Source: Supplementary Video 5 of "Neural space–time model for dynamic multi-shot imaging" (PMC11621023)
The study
The authors develop a computational method (NSTM) for microscopes that combine several sequential raw images into one picture. It fits a scene and its motion together, without pre-training. They test it on several imaging systems, including three-dimensional structured illumination microscopy (3D SIM).

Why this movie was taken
It applies the method to a densely labelled structure in a living cell. The cell is a human RPE-1 cell expressing LifeAct-HaloTag, stained with Janelia Fluor JF585; the grey signal reports F-actin. No treatment is described. Raw data were 20 planes 150 nm apart, with three illumination orientations and five phase shifts per plane, 5 ms exposure and about 300 ms delay at each orientation change. It is a single-panel computed rendering; the viewing angle and zoom differ between frames, so apparent movement may be the virtual camera. The label "t1 (rotation 1)" probably means time point 1, illumination orientation 1. No clock is printed. Scale bar 5 µm; its drawn length changes with zoom. The origin of the straight-edged rectangular blocks is not stated.

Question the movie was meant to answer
How does the reconstructed F-actin look in three dimensions, and does it differ between time points within an acquisition?

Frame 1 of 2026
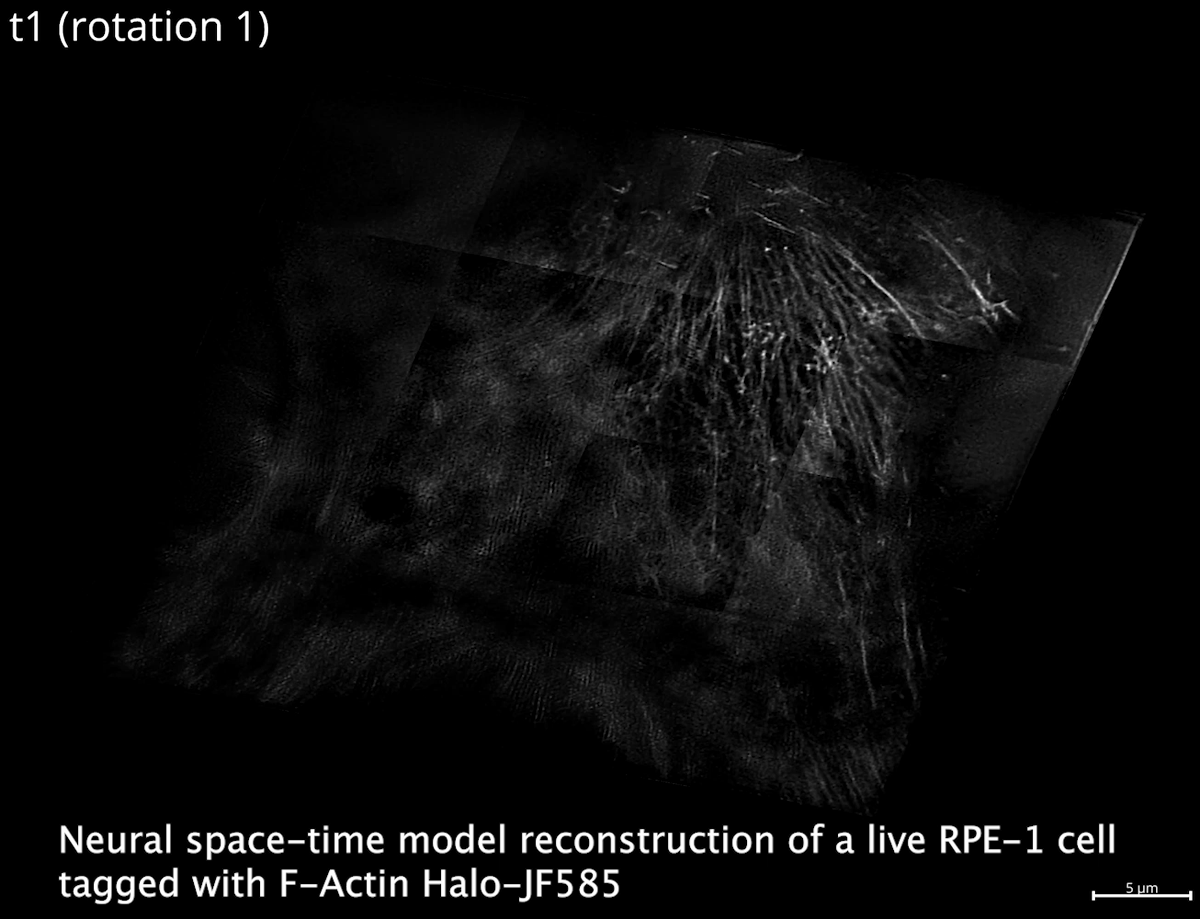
This human retinal pigment epithelial cell holds its shape with F-actin, which LifeAct reports by binding filaments. In spread cells generally, a thin cortical mesh lies beneath the membrane, while crosslinked bundles, many contracted by myosin II and anchored at adhesions, carry tension. Filaments assemble, disassemble and slide continuously. Each illumination orientation needs about 0.5 s of exposure plus a 0.3 s delay, so the experiment asks whether actin shifts within a single acquisition of roughly two seconds. Fast protrusions, ruffles or small puncta could move detectably in that time; anchored bundles should barely change.

At the first time point, the cell has a strongly polarised actin organisation. Dozens of thin bundles fan out from one region near the cell's edge, probably stress fibres or related bundles aligned along tension, though neither myosin nor adhesions are labelled. Bright knots among them may be dense actin foci, such as endocytic patches or short surface protrusions seen end-on. A few isolated, straight bundles run along the flank, while the rest of the cell shows a weaker, hazier signal, perhaps cortical mesh. The fine regular striping there may be residual illumination pattern, and brightness steps at block edges are not cell boundaries. One frame cannot show movement.

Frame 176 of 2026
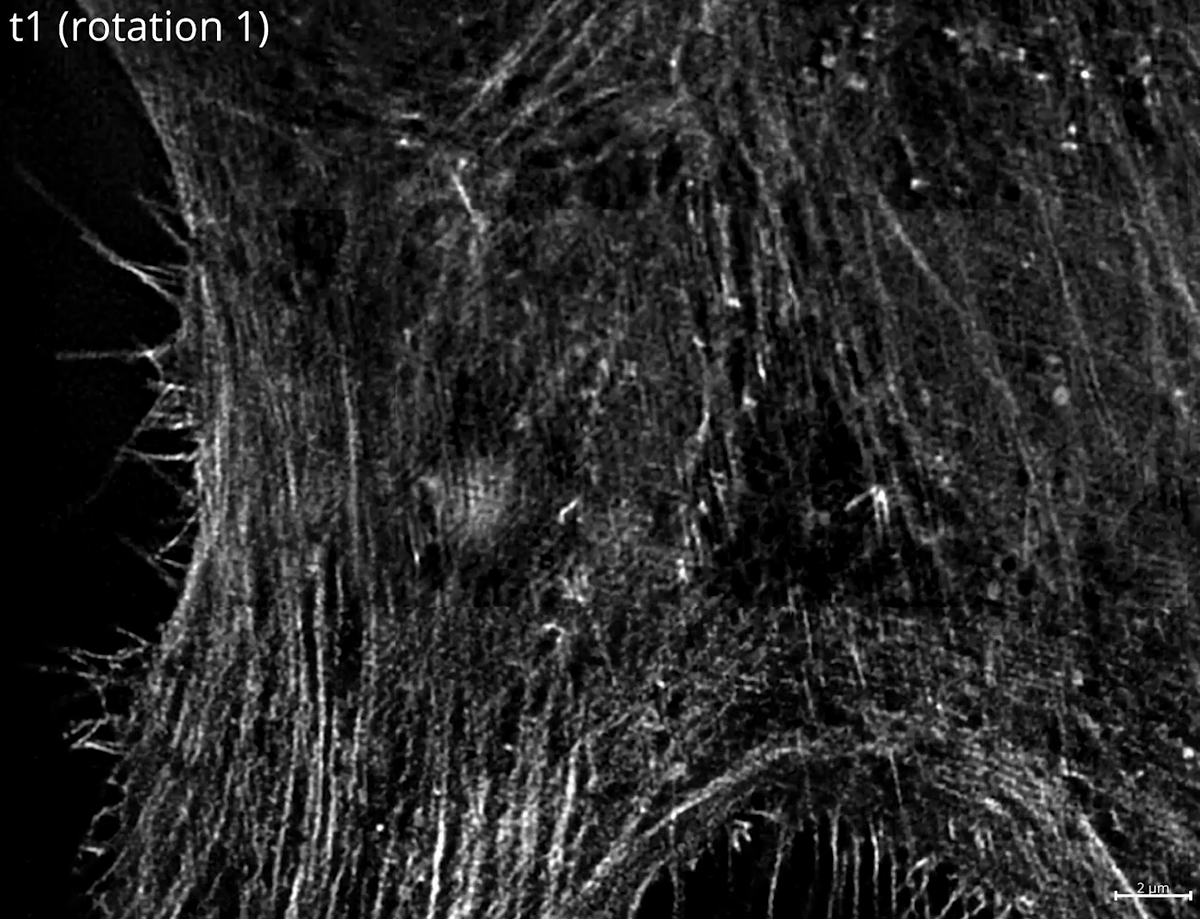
The cell has not moved on in time: every view is still labelled t1. The rendering steps up through its depth and partway back, then closes in, so the changing actin is a tour of layers. The fan is sharpest near the bottom; the opposite flank's bundles and the actin-lined edges sharpen a few planes higher; near the top only a mesh over the central region remains. My first note's polarisation and haze therefore came largely from one low plane cutting a basal layer that seems tilted.

Inward-curved edges between corners are lined by actin bundles. In other cells, edges spanning adhesive sites bow inward as similar arcs, balancing contractility and elasticity (PMC8391736); that is likely here. Thin actin-rich processes project from the flank and into the gap beyond the concave edge. They could be filopodia or retraction fibres; only movement would separate them. A compact, bright body about 2 µm across is sharp only near the top. It leaves a diffuse patch among the flank bundles in the final plane, so that patch is blur from a structure above them, perhaps an actin-rich surface protrusion or vesicle.

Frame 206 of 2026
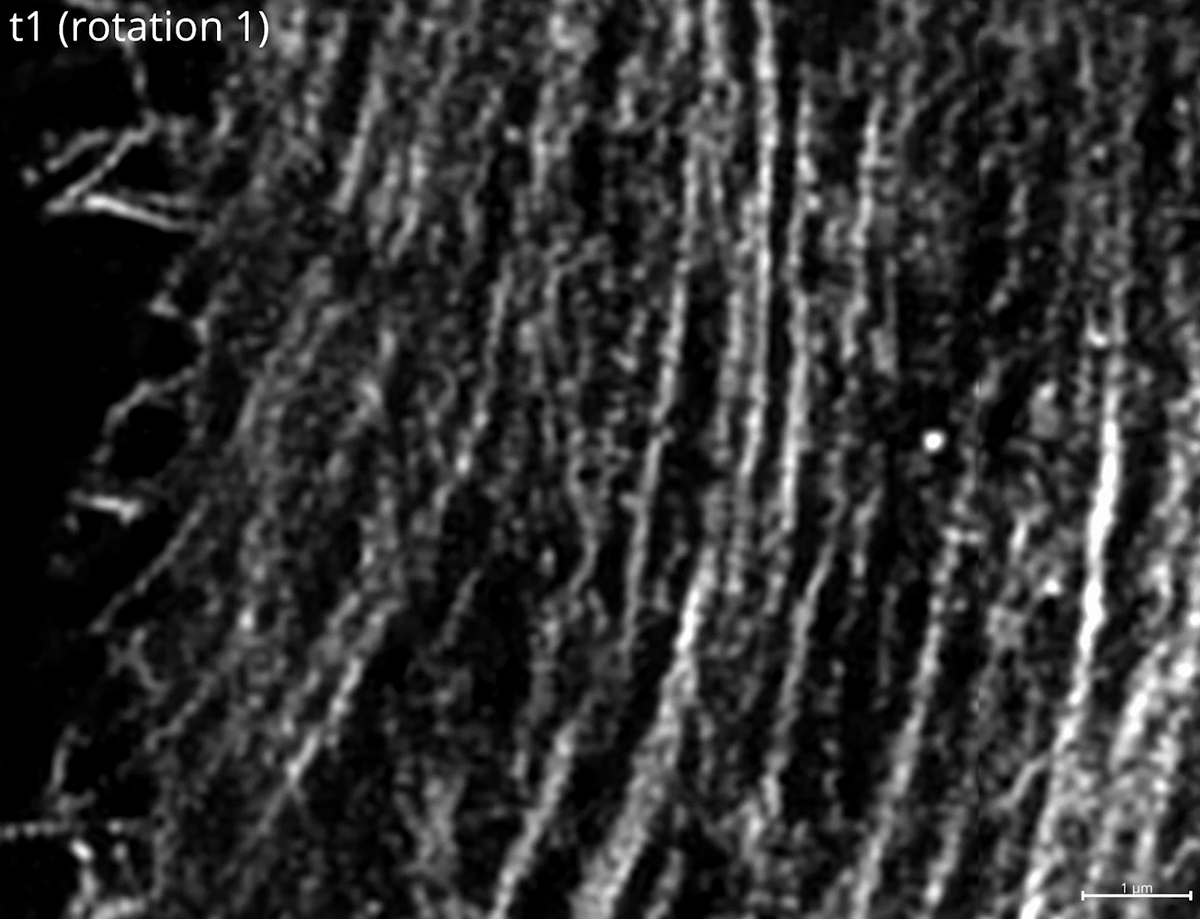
The actin network has not advanced in time: the label still reads t1, and the same bundles and bright dot persist as the view closes in on the flank, so their enlargement is magnification, not growth.

At this scale the flank's tension-bearing array proves to be many separate bundles, mostly about 0.15 µm wide, close to what 3D SIM can resolve, so their true widths may be smaller and each probably holds many filaments. They run roughly parallel, then splay and sometimes merge further along, as expected if several bundles share load along a common axis. Some fade out within the cell, either ending at adhesions or leaving this plane. Their beaded look could reflect uneven crosslinking, but reconstruction noise would look similar.

The edge processes now weaken my filopodia reading: several meet in V shapes or close into small loops around empty gaps, suggesting retraction fibres or a scalloped, thin membrane margin held at points. The isolated dot, about 0.2 µm across, could be an endocytic actin patch or a protrusion seen end-on.

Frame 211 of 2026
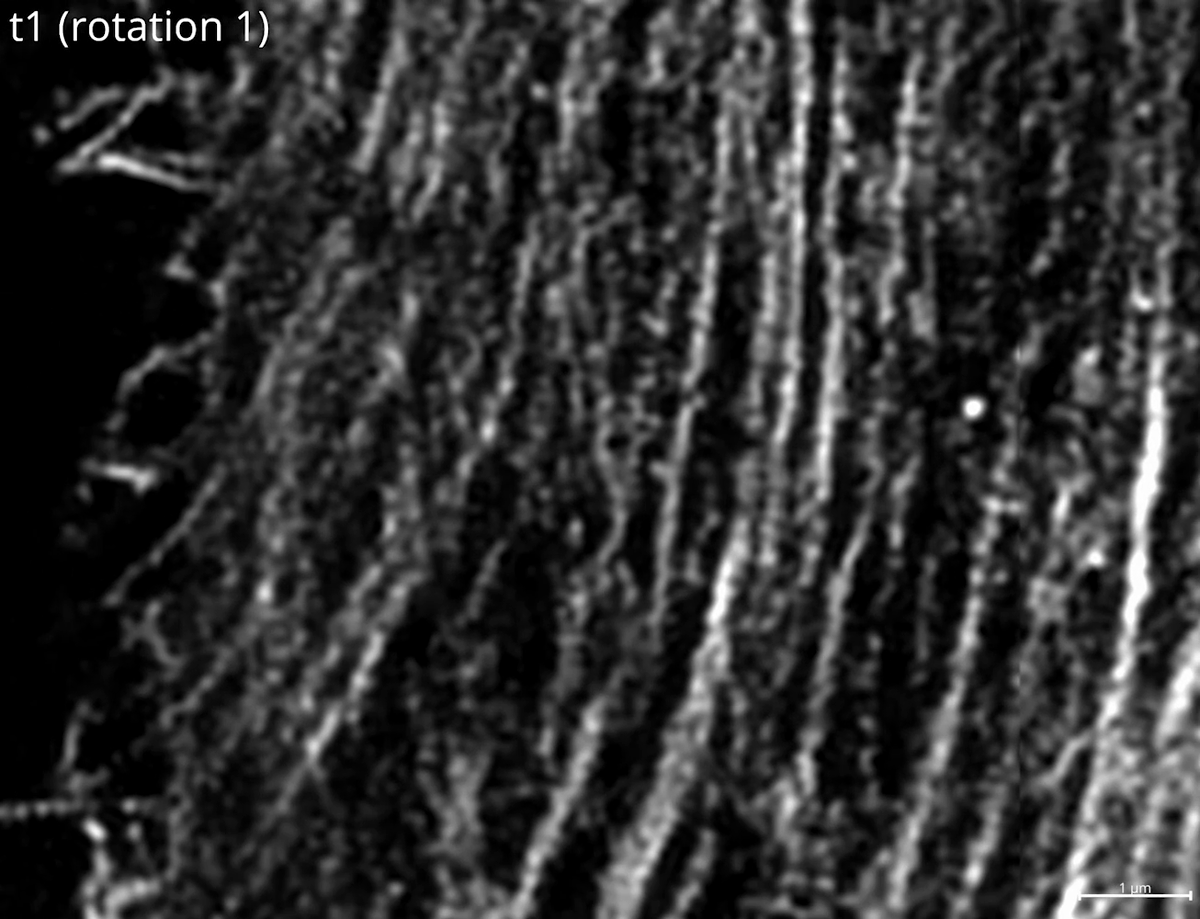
The actin network shows no biological change here: the label still reads t1, and the flank bundles, edge loops and bright dot keep their relative positions while the view shifts and magnifies by about 4%, matching the longer scale bar. Because this is still a single reconstructed moment, the unchanged pattern says nothing about how stable the bundles or the dot are. That needs a later time point.

The brightest bundle does show how the array may be linked. A thinner strand meets it at a shallow angle, and the bundle continues into a broader mesh of fainter actin. In other adherent cells, such junctions let neighbouring bundles share tension or fuse, so this strand is probably a side connection, although two bundles overlapping in depth could look the same.

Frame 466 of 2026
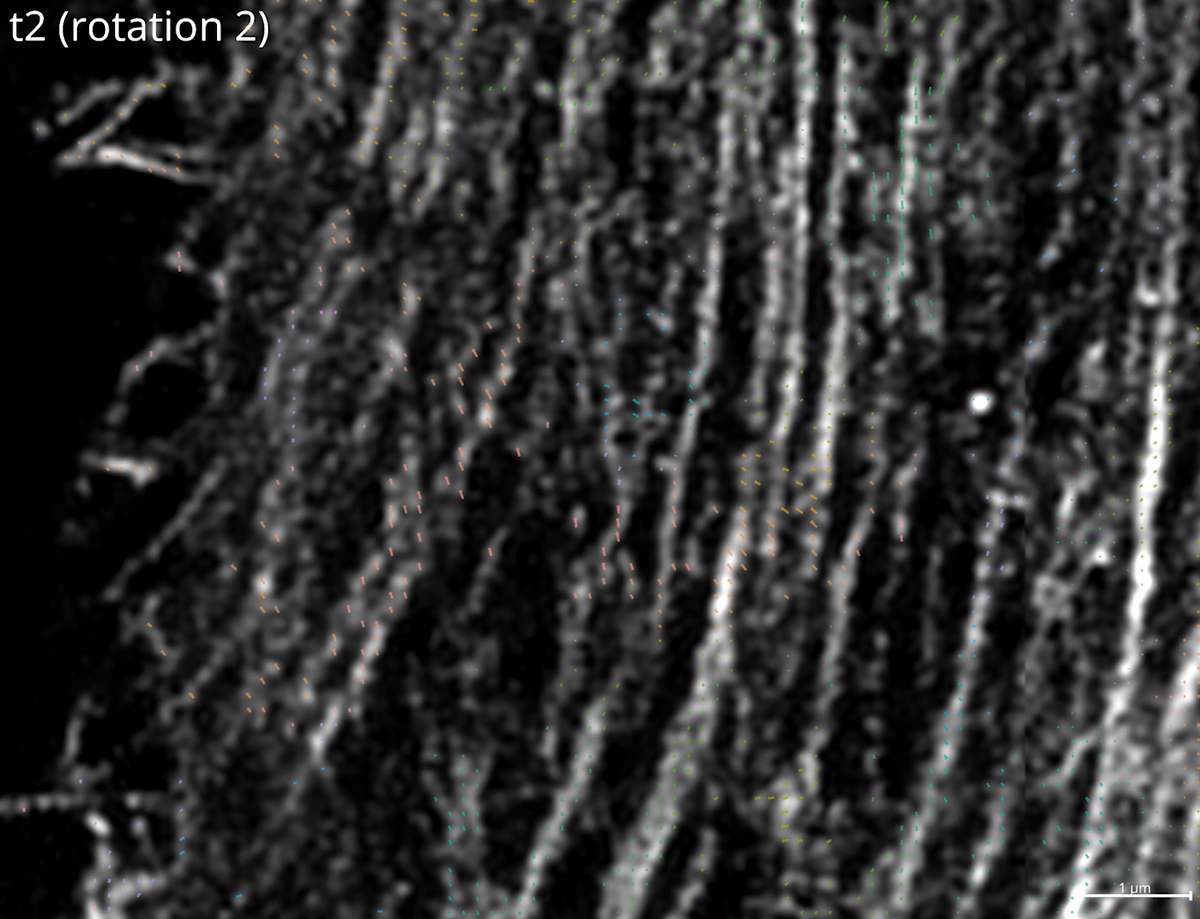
The actin network shifts within one acquisition, but only by tens of nanometres. From t1 to t2 most flank bundles, the edge loops and the V-shaped processes move by about 0.01–0.05 µm, and the isolated dot by about 0.02 µm. At t3 the dot moves a further 0.05 µm, mainly along the bundle axis, or roughly 0.07 µm/s at 0.8 s spacing. The edge is not a fixed reference: its loops and processes shift by 0.02–0.03 µm, mostly the same way as the dot, so part of the motion could be whole-cell or stage drift. The return to t2 is playback reversing, not recoil.

No bundle visibly forms, breaks or changes length, so the network is probably carried or slightly strained rather than remodelled. The processes keep their shapes, which gives no sign of active filopodia, though two seconds is short. The overlaid motion vectors differ between regions, some running along bundles, as sliding or flow could produce. They are fitted estimates, and motion along a uniform bundle is poorly constrained, so mismatch between illumination orientations could mimic it.

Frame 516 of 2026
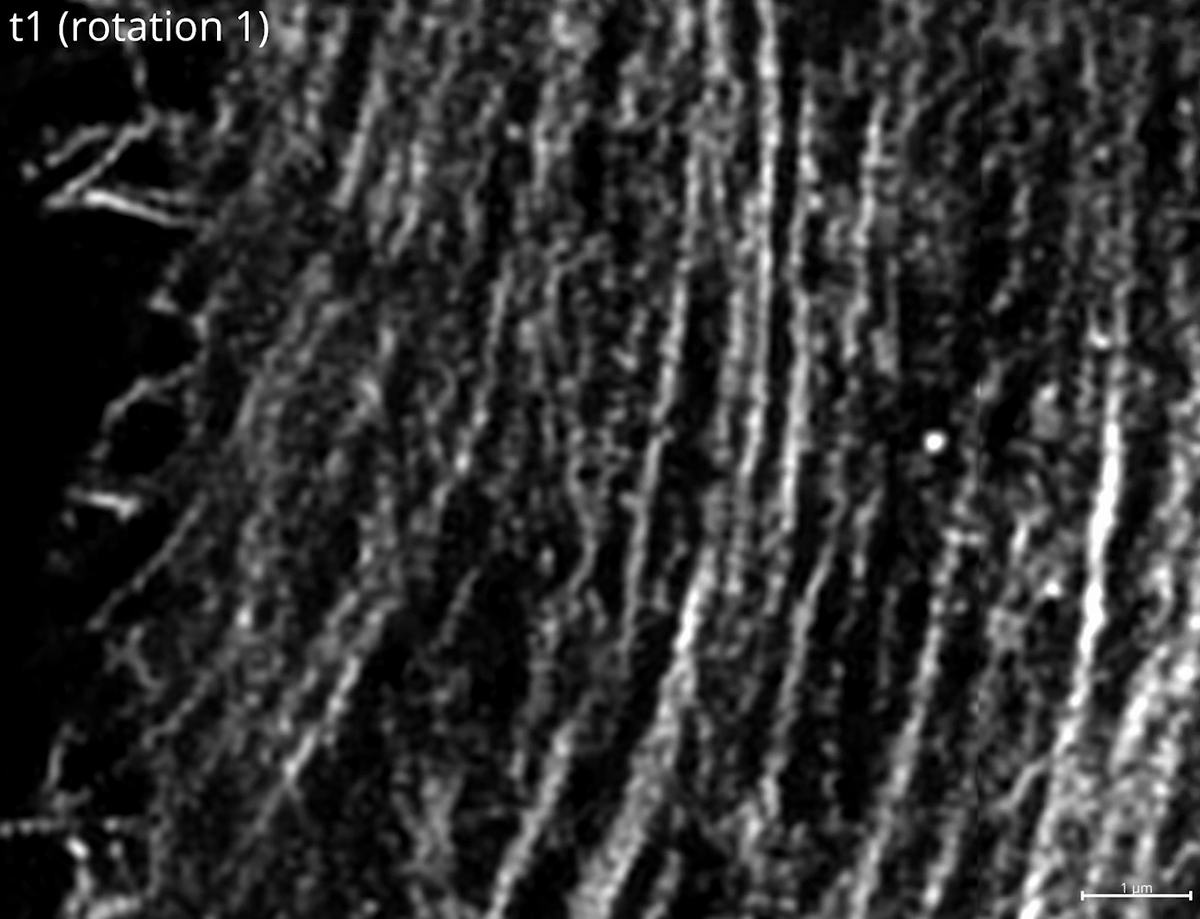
The actin network shows no new biological change. Playback returns from t2 to t1, then holds there while the view moves and pulls back by about 4%, so the shared displacement of bundles, edge loops and dot is the camera, not actin flow. Because this revisits the same reconstructed moment, the return neither shows elastic recoil nor independently confirms the earlier motion.

With the vectors gone, the interior shows more than parallel cables: near the brightest bundle sits a small ring- or star-like node, roughly 0.3 µm across, beside a compact spot. In other cells such nodes can be branched or crosslinked actin, sometimes around vesicles, but here it could be overlapping strands.

A faint straight seam through this region suggests separately reconstructed patches, so the regional motion differences I linked to sliding may partly reflect separate fits.

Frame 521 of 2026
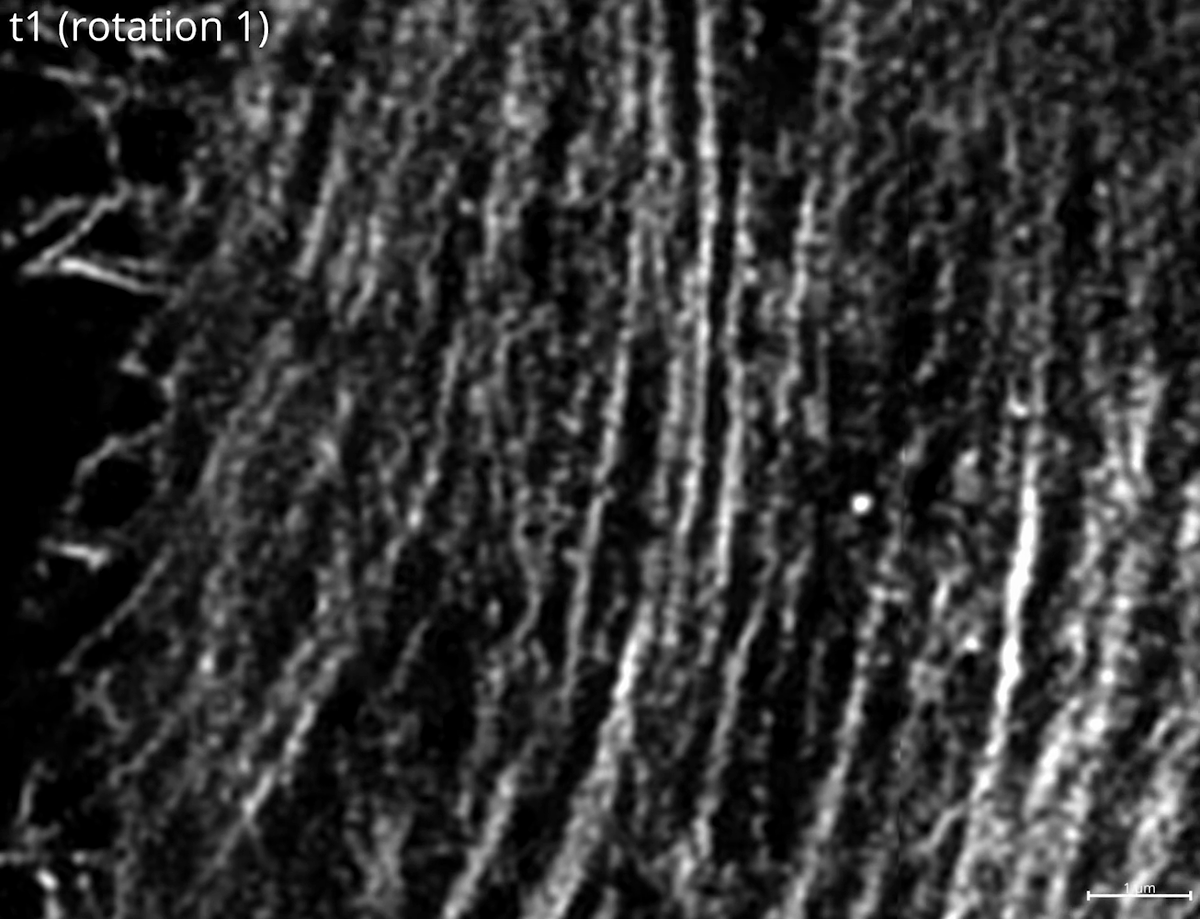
The actin network does not change biologically here: the label still reads t1, and the edge loops, bright dot, ring-like node and bundles keep their relative positions while the camera pans and pulls back by about 5%.

The pan uncovers more of the cell's interior. Beyond the brightest bundle, actin forms broader, uneven cables embedded in mesh, several roughly twice as wide as the slender flank bundles. They may be thicker, more crosslinked stress fibres, or thin bundles stacked in depth. Farther along the cell, this order gives way to a fine granular texture with few continuous cables, perhaps cortical mesh where the bundles leave the plane, although reconstruction noise could look similar.

A short strand crossing one interior bundle stops at the straight seam, so I would not treat it as a genuine crosslink. The ring-like node lies only about 0.2 µm from that seam, which makes my earlier reading of it less secure.

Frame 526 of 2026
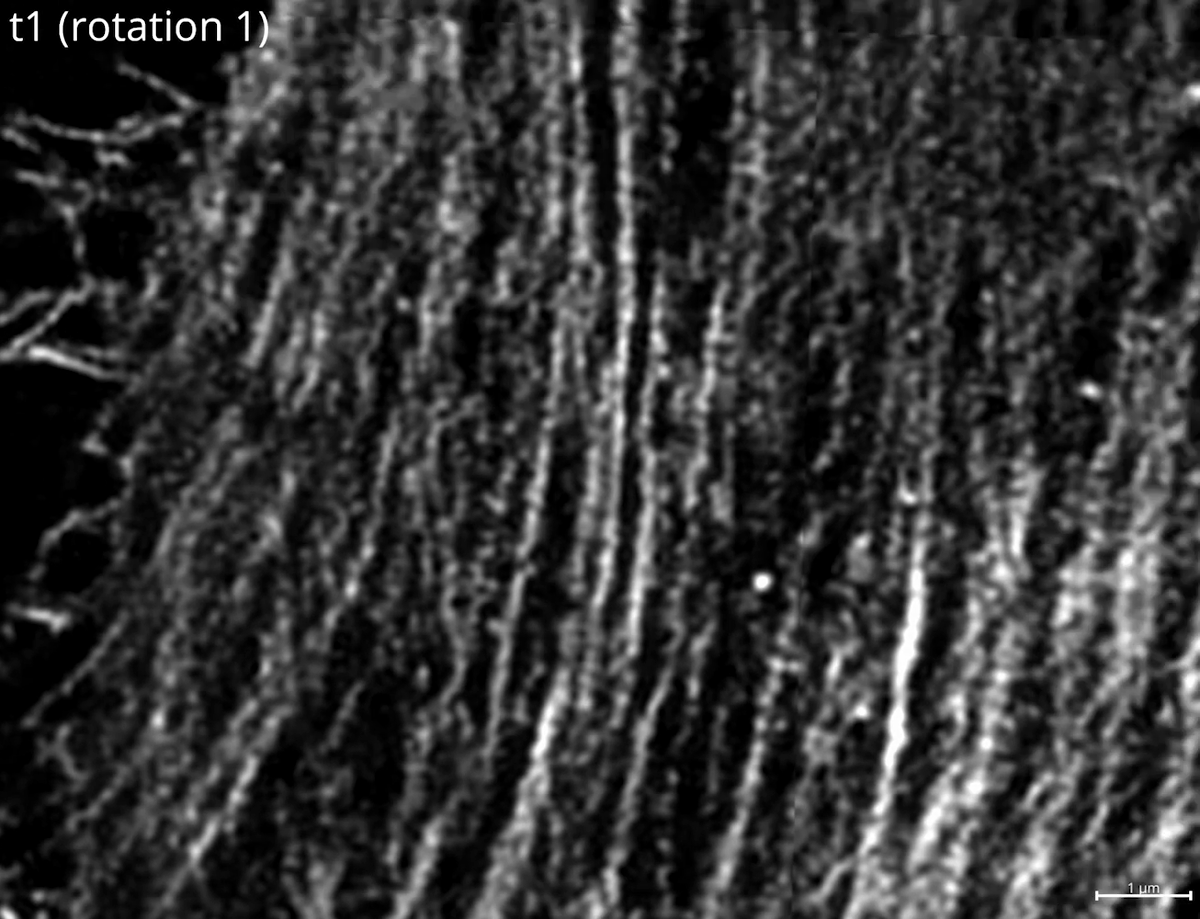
The actin network shows no biological change: the label still reads t1, and the dot, ring-like node and bundles keep their relative positions while the camera pans and pulls back by about 8%.

The wider view shows that the thick interior cables belong to a broader array. Deeper in the cell, neighbouring cables are joined by patches of mesh and at least one short crosswise strand, giving a partly ladder-like texture. In other cells, crosslinked actin between stress fibres spreads load sideways, and that is plausible here, although overlap in depth could mimic it. Several of these cables and the brightest bundle fade into the granular zone along a slanted front, while the flank bundles run on past it. A shared fade fits an actin layer tilting out of this plane better than many bundles ending independently.

A second compact, slightly elongated spot lies among the interior cables, so the isolated dot is not unique. At the margin, two slender processes converge on one point, again suggesting an edge held at discrete sites.

